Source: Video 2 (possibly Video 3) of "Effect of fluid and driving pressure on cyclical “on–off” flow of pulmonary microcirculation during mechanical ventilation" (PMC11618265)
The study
The authors induce acute respiratory distress syndrome in anaesthetised New Zealand White rabbits by saline lung lavage, ventilate them at high (30 cmH2O) or low (15 cmH2O) driving pressure with zero PEEP, and image the lung surface through a small chest-wall window before and after saline loading.

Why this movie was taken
It is one of four example clips. If Video 2: high driving pressure, before fluid loading (central venous pressure 2-4 mmHg), end of expiration. If Video 3: low driving pressure, after fluid loading (8-10 mmHg), end of inspiration. Single panel, label-free greyscale sidestream dark field microscopy; blood absorbs the light and generally appears dark. The field holds alveoli and surrounding capillaries, unmarked. Field about 0.73 x 0.55 mm, 1.1 µm per pixel; stated acquisition 30 frames per second, clips of about 10 s. No printed clock or scale bar.

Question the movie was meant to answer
What do the alveoli look like at this point of the breath, and how many surrounding capillaries carry flow, at what speed and how steadily?

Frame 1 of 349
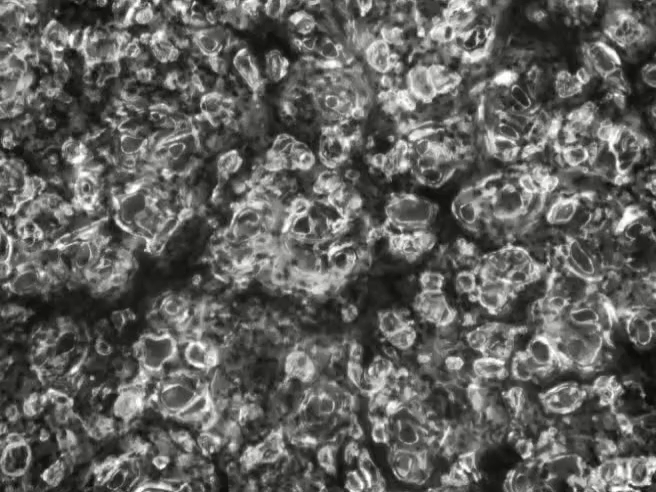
This is the surface of a surfactant-depleted rabbit lung, where alveoli share thin septa with a dense capillary mesh. Normally surfactant lowers surface tension enough to keep small air spaces open at low pressure, and red cells pass through the septa in a short path for gas exchange. Saline lavage washes surfactant out, so with zero PEEP alveoli tend to close between breaths. Airway pressure and central venous pressure then act on the same septal capillaries: the first can squeeze them, the second can distend them. The clip tests how that balance sets alveolar size and capillary flow.

Here aeration is patchy. Air spaces, outlined by bright scattering at what are probably air-liquid interfaces, are mostly a few tens of micrometres across, irregular and clustered, smaller than the roughly 100 µm typical of inflated rabbit alveoli. Between them lies dark, blood-absorbing tissue, in places 30 µm or more wide, too broad for single capillaries; it is probably larger vessels or crowded, collapsed septa. This fits partial collapse and favours end-expiration, but poorly recruited lung at low inspiratory pressure could look similar, so it does not settle which clip this is. A single frame shows where blood may lie, not whether it flows.

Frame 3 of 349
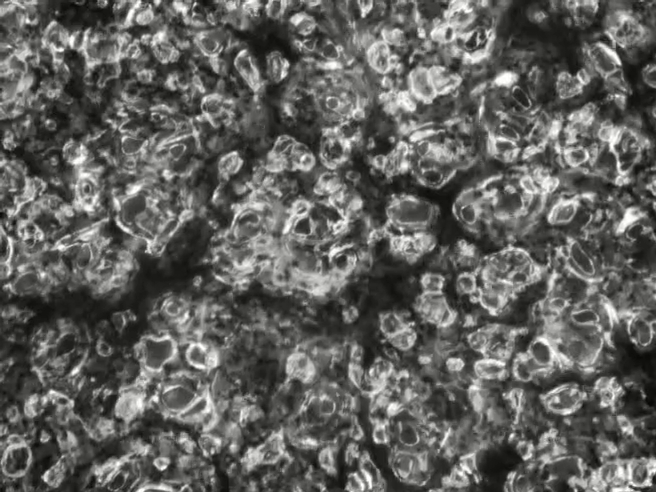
The alveoli are essentially still over these two frame intervals, about 67 ms at the stated 30 frames per second, while blood may already be moving between them. The air spaces keep their outlines, and none visibly opens, closes or merges; the tissue shifts by only one or two micrometres, small enough to be cardiac motion. This fits a pause in the breath, but tissue in mid-breath could also move little in so short a time, so it does not separate end-expiration from end-inspiration.

In the small vessel beside the cluster above the large oval air space, pale streaks advance toward the dark junction next to the oval cluster, by very roughly 6-7 µm per frame, or about 200 µm/s. Plasma gaps or sparse red cells carried along the lumen would do this; two intervals are too few to trust the speed. The broad blood-absorbing bands between clusters keep their width and stay uniformly dark, so flow in them cannot be judged.

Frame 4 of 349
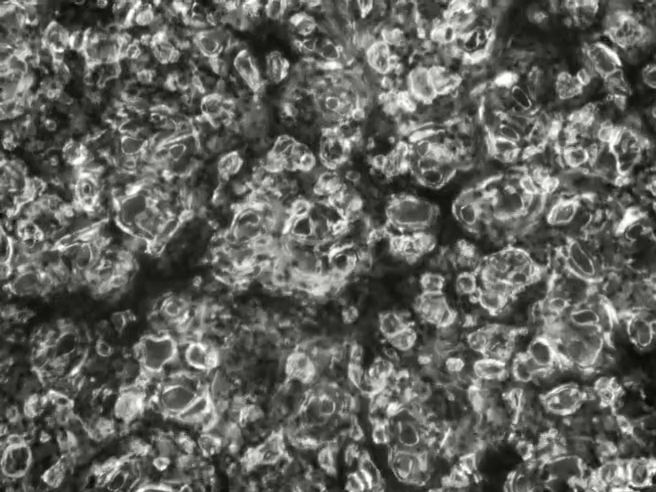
The alveoli did not visibly change over this single frame interval, about 33 ms at the stated rate, but the pale streaks in the small vessel above the oval cluster keep moving toward the dark junction. They advance by about 6-7 µm, roughly 200 µm/s, in the same direction as before, which makes a passing column of plasma gaps and red cells more likely than a chance flicker. Even the larger air spaces and the small ones around them keep their outlines, and the tissue shifts by well under a micrometre, so moving tissue does not explain the streaks.

The broad blood-absorbing bands between clusters stay evenly dark and equally wide. If they are vessels, this does not mean their blood is stagnant: densely packed red cells absorb almost uniformly and can move without leaving a visible trace. Flow shows best where red cells and plasma gaps alternate. The end of the breath remains unread.

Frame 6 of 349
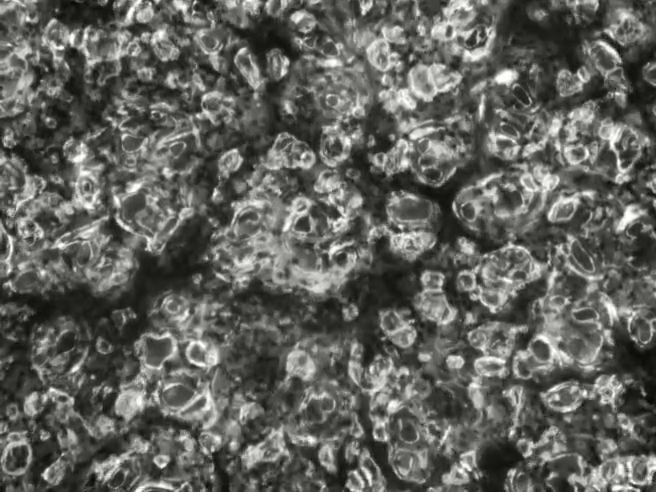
Blood is probably passing through the small vessel beside the cluster just above the large oval air space, while the alveoli hold their size over these 67 ms. A pale stretch roughly 25-30 µm long, at the border between this vessel and the cluster, is still present after the first 33 ms and has darkened by the second. The whole tissue jolts by about 2.6 µm in the first of these intervals, probably with a heartbeat, but the stretch stays through that jolt and darkens afterwards, so displacement alone does not explain it. Because pale streaks had already been travelling along this vessel toward the dark junction, denser blood replacing a plasma gap is the more likely reading. A slight tilt of the air-liquid interface could still dim this one border.

No air space opens or collapses, and the broad blood-absorbing bands do not visibly change.

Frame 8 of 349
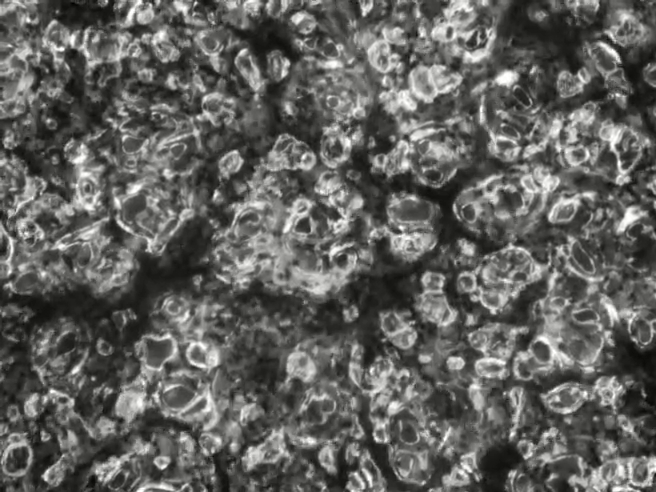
Blood is moving through the small vessel that changed earlier, beside the cluster above the large oval one, and it runs toward the dark junction next to the oval air space. Over the first eight frames pale streaks, probably plasma gaps or sparse red cells, slide down the vessel at roughly 200-300 µm/s; by the current frame denser blood has followed, the lumen is darker and the cluster's edge stands out as a thin bright line. At about 20 µm wide this is an arteriole or venule rather than a septal capillary.

A narrower path crossing the scalloped cluster below the oval one also carries pale and dark segments, at very roughly 100-200 µm/s, so septal capillaries are probably perfused too. The alveoli keep their size throughout. Blood is therefore passing around air spaces that neither recruit nor collapse.

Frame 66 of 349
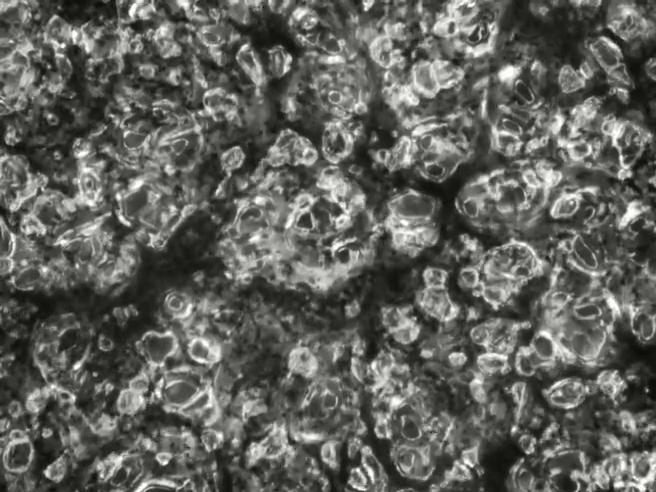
Blood keeps flowing through a lung whose larger alveoli barely change over about 1.9 s. In the small vessel above the oval cluster, streaks run toward the dark junction at about 300 µm/s. Capillary flow is slower and uneven: about 165 µm/s across the scalloped cluster below the oval one, but only about 50 µm/s in the septum between two stacked air spaces beside the junction. A pale streak alongside the vessel stays fixed while these pass, so it is a separate reflection or interface.

The tissue's small motion repeats about every seven frames, or 0.23 s. That is roughly 260 per minute, plausible for a rabbit's heart and far too fast for breathing. Cluster spacing stays constant to about 0.1%, so the lung is probably held in a pause.

One air space is shrinking. On the far side of the large central cluster from the oval one, a small space beside a ring-marked neighbour narrows from about 30 to 20 µm. Surface tension squeezing it, gas absorption or inflow of liquid could each do this.

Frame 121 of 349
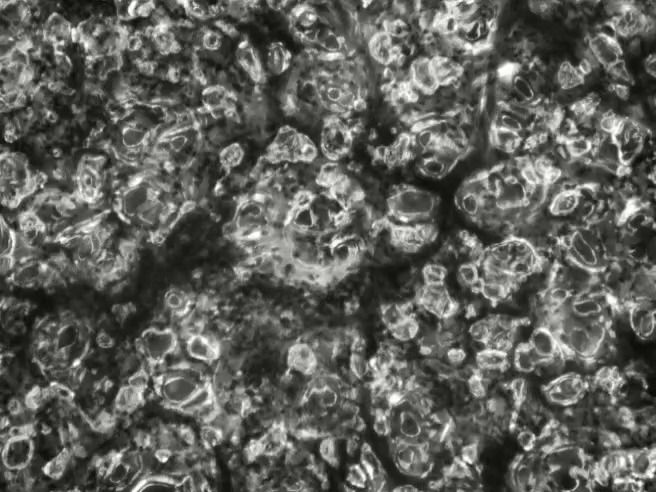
The small air space that had been shrinking now disappears, about 2.5 s into the clip. It narrows from about 20 to 14 µm over some 0.2 s, then its bright outline is lost within a few frames, while the ring-marked space beside it persists. A gradual shrinkage ending abruptly fits collapse under surface tension, since a smaller radius raises the collapsing pressure; liquid filling or a dissolving bubble would look similar. The edge of the large central cluster facing the broad dark band also darkens over about 1.5 s, across a strip roughly 30 µm wide, so a second patch probably loses air or becomes covered by blood or liquid.

Flow quickens meanwhile. The septal capillary between the stacked air spaces speeds up from about 50 to 130 µm/s, and the small vessel above the oval cluster from about 300 to 360 µm/s. That vessel also darkens and becomes traceable farther up, probably with more red cells. Its neighbouring pale streak stays in place.

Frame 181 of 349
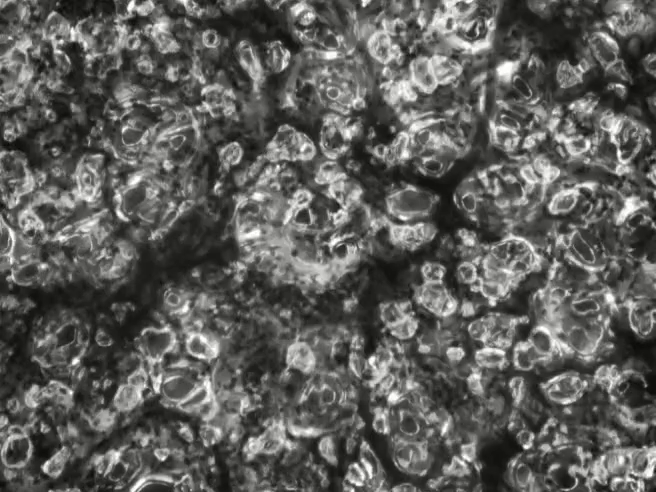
Another air-space cluster is partly lost while the lung stays paused and perfused. Near the edge of the field, on the opposite side from the oval cluster, a bright patch about 50 µm across fades over this 2 s interval, fastest at about 5.3-5.6 s, leaving a single ring-like space roughly 20 µm wide against dark tissue. Collapse or flooding would both remove the scattering interface, and cluster spacing elsewhere does not change, so this is local loss rather than lung deflation. Small rings inside larger rounded outlines elsewhere may be air pockets or menisci within partly flooded alveoli, so their size need not equal alveolar size.

Blood still runs down the small vessel toward the junction, at about 400 µm/s, and through septal capillaries at about 130-230 µm/s, with a slower one beside the ringed alveolus below the central cluster at about 40 µm/s. Dark segments have begun to creep across the oval cluster as well, probably blood entering capillaries over it. The vessel's pale streak remains fixed.

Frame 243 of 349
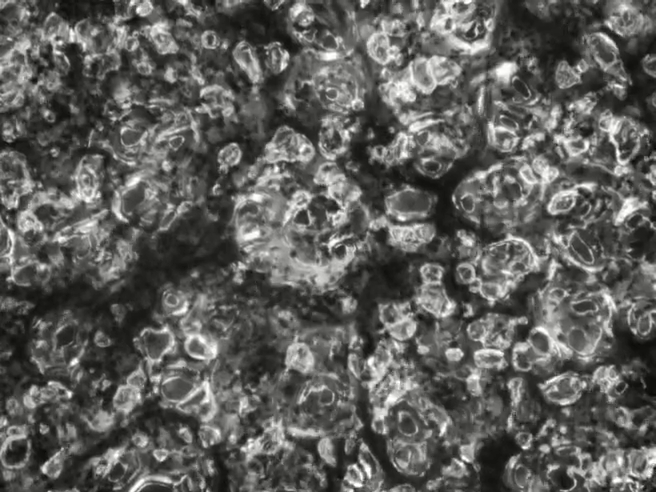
Blood flow in the small vessel above the oval cluster has quickened to about 530 µm/s, and its red-cell column is visibly broken. A pale, plasma-rich gap crosses it at about 7.4 s, and another is entering at the current frame, which is why its lumen looks paler and streaked. The fixed reflection beside it has not changed. Septal capillaries also run intermittently, about 75 µm/s between the stacked air spaces and 260 µm/s across the scalloped cluster, while dark segments cross the oval cluster's capillaries more often. Perfusion is present but discontinuous.

Air and liquid are probably still rearranging too. Below the scalloped cluster, beside a dark vessel, a flecked group of small spaces brightens from about 6.8 s and now meets the rounded space below along a diagonal edge. Liquid redistribution could do this without adding air. The broad vessels show no sustained change in width, and no general recruitment or closure follows over these 2.1 s.

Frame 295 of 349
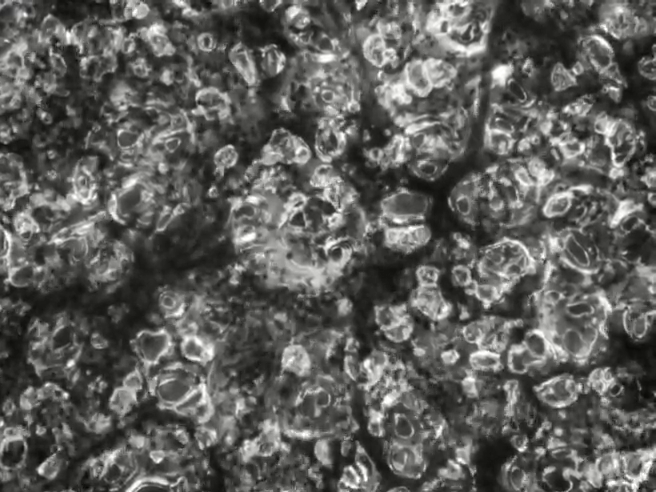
Capillary flow is being redistributed while the alveoli show no general recruitment or collapse over about 1.7 s. The pale gap entering the small vessel above the oval cluster clears the junction within about 0.2 s, and darker, denser blood follows at about 560 µm/s. In a capillary below the scalloped cluster, pale and dark segments begin to pass from about 8.7 s, at roughly 100 µm/s. In the one leaving the ringed alveolus below the central cluster, they slow to about 15 µm/s. Over the oval cluster, dark segments now cross at about 75 µm/s. Some septal paths thus open or speed up as others stall, which fits changing local resistance or plugging by blood cells; nothing here reports which.

The flecked group that had brightened beside the dark vessel dims again, and part of it goes dark, so that gain of interface was transient. In the large alveolus near the edge of the field, the small flattened ring and adjoining two-lobed space keep their shapes. The broad vessels show no sustained change in width.

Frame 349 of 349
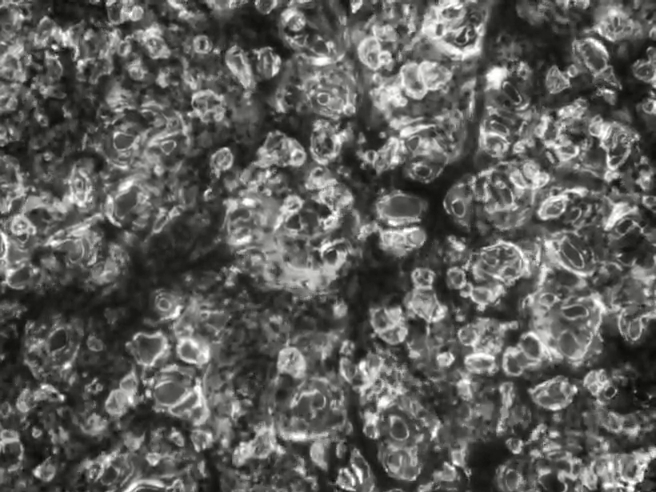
Blood now fills and crosses the capillaries over the oval cluster, which is why its banded outlines give way to a clearer elongated loop. These paths have darkened and their dark segments pass at roughly 165 µm/s, about twice as fast as in the previous interval, although the left-hand path is hard to time. Elsewhere flow fails: in the capillary across the scalloped cluster, passing gaps cease at about 10 s, and the one leaving the ringed alveolus is nearly still. A continuous red-cell column could also hide motion, so those two may be stalled or merely uniform. The small vessel above the oval cluster still carries blood to the junction at about 560 µm/s, with another pale gap near the end.

The lung remains partly collapsed and probably paused. Over about 1.8 s the surface slides by roughly 5 µm and shrinks by under 0.3%, without the spreading inflation should bring. Small, irregular, probably liquid-containing air spaces are therefore perfused by slow, uneven capillary flow; the end of the breath is not fixed by motion alone, though expiration remains plausible.

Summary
Lavage removes surfactant, so surface tension can close alveoli at low pressure. Their septal capillaries fill according to the balance of airway and vascular pressures. Over about 11.6 s this lung stayed patchily aerated, with small, irregular, probably partly flooded air spaces. The tissue ripples about once per seven frames (roughly 260 per minute) on a slow drift. Cluster spacing holds to about 0.1% for the first 6-7 s, then contracts by about 0.5% by the end. The heart was therefore probably nudging a paused lung.

Blood moved throughout. In at least 13 traced segments, red cells and plasma gaps travel along the lumen. The small vessel above the oval cluster ran toward the dark junction and quickened from about 300 to 560 µm/s, darkening as it did so. Septal capillaries ran at about 10-260 µm/s, and individual ones started, sped up, slowed or stopped. Meanwhile air was lost locally: one small space shrank from about 30 µm and vanished at 2.5 s, the edge of the central cluster darkened over about 2-4 s, and part of another cluster faded, fastest near 5.5 s.

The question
The movie answers most of it. Frames 1, 66, 243 and 349 show small, clustered, irregular air spaces, many probably containing liquid, with local losses but no general recruitment. Flow is visible in two small vessels (about 300-600 µm/s) and eleven capillary segments (about 10-260 µm/s). Flow is unsteady: plasma gaps interrupt the small vessel (about 7.4, 8.1 and 11 s), and one capillary stops showing passing gaps at about 10 s. The count is a minimum, because uniformly packed blood, as in the broad dark bands, hides motion, and speeds assume 30 frames per second.

The end of the breath is not shown directly. Small air spaces with many perfused but slow, discontinuous capillaries match the authors' description of Video 2 (high driving pressure, end of expiration) better than Video 3's normal-sized alveoli with only occasional sluggish flow.

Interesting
1. A small air space shrank steadily, then vanished at 2.5 s, during the apparent pause. Accelerating shrinkage fits surface-tension-driven collapse, but gas absorption or liquid filling could look similar. I am confident the loss is local, since its neighbour persists, but unsure of the mechanism. Faster imaging with airway pressure recorded, before and after surfactant replacement, would test this.

2. Capillaries over the oval cluster filled and quickened (frames 160-349) while others slowed or stopped. Flow may be switching between septal paths as local resistance changes or blood cells plug a segment. My confidence in the switching is high and in its cause low. Labelled red cells, already used to measure flow in rabbit lung (PMC7145899), with labelled leukocytes would separate plugging from pressure.

3. The small vessel became darker and faster over the clip. More red cells probably entered it during the hold, as vascular and airway pressures settled. Blood in two capillaries beside its junction runs away from it, so it may be a feeding arteriole; that is tentative. Recording both pressures during a timed hold would test whether flow follows them.

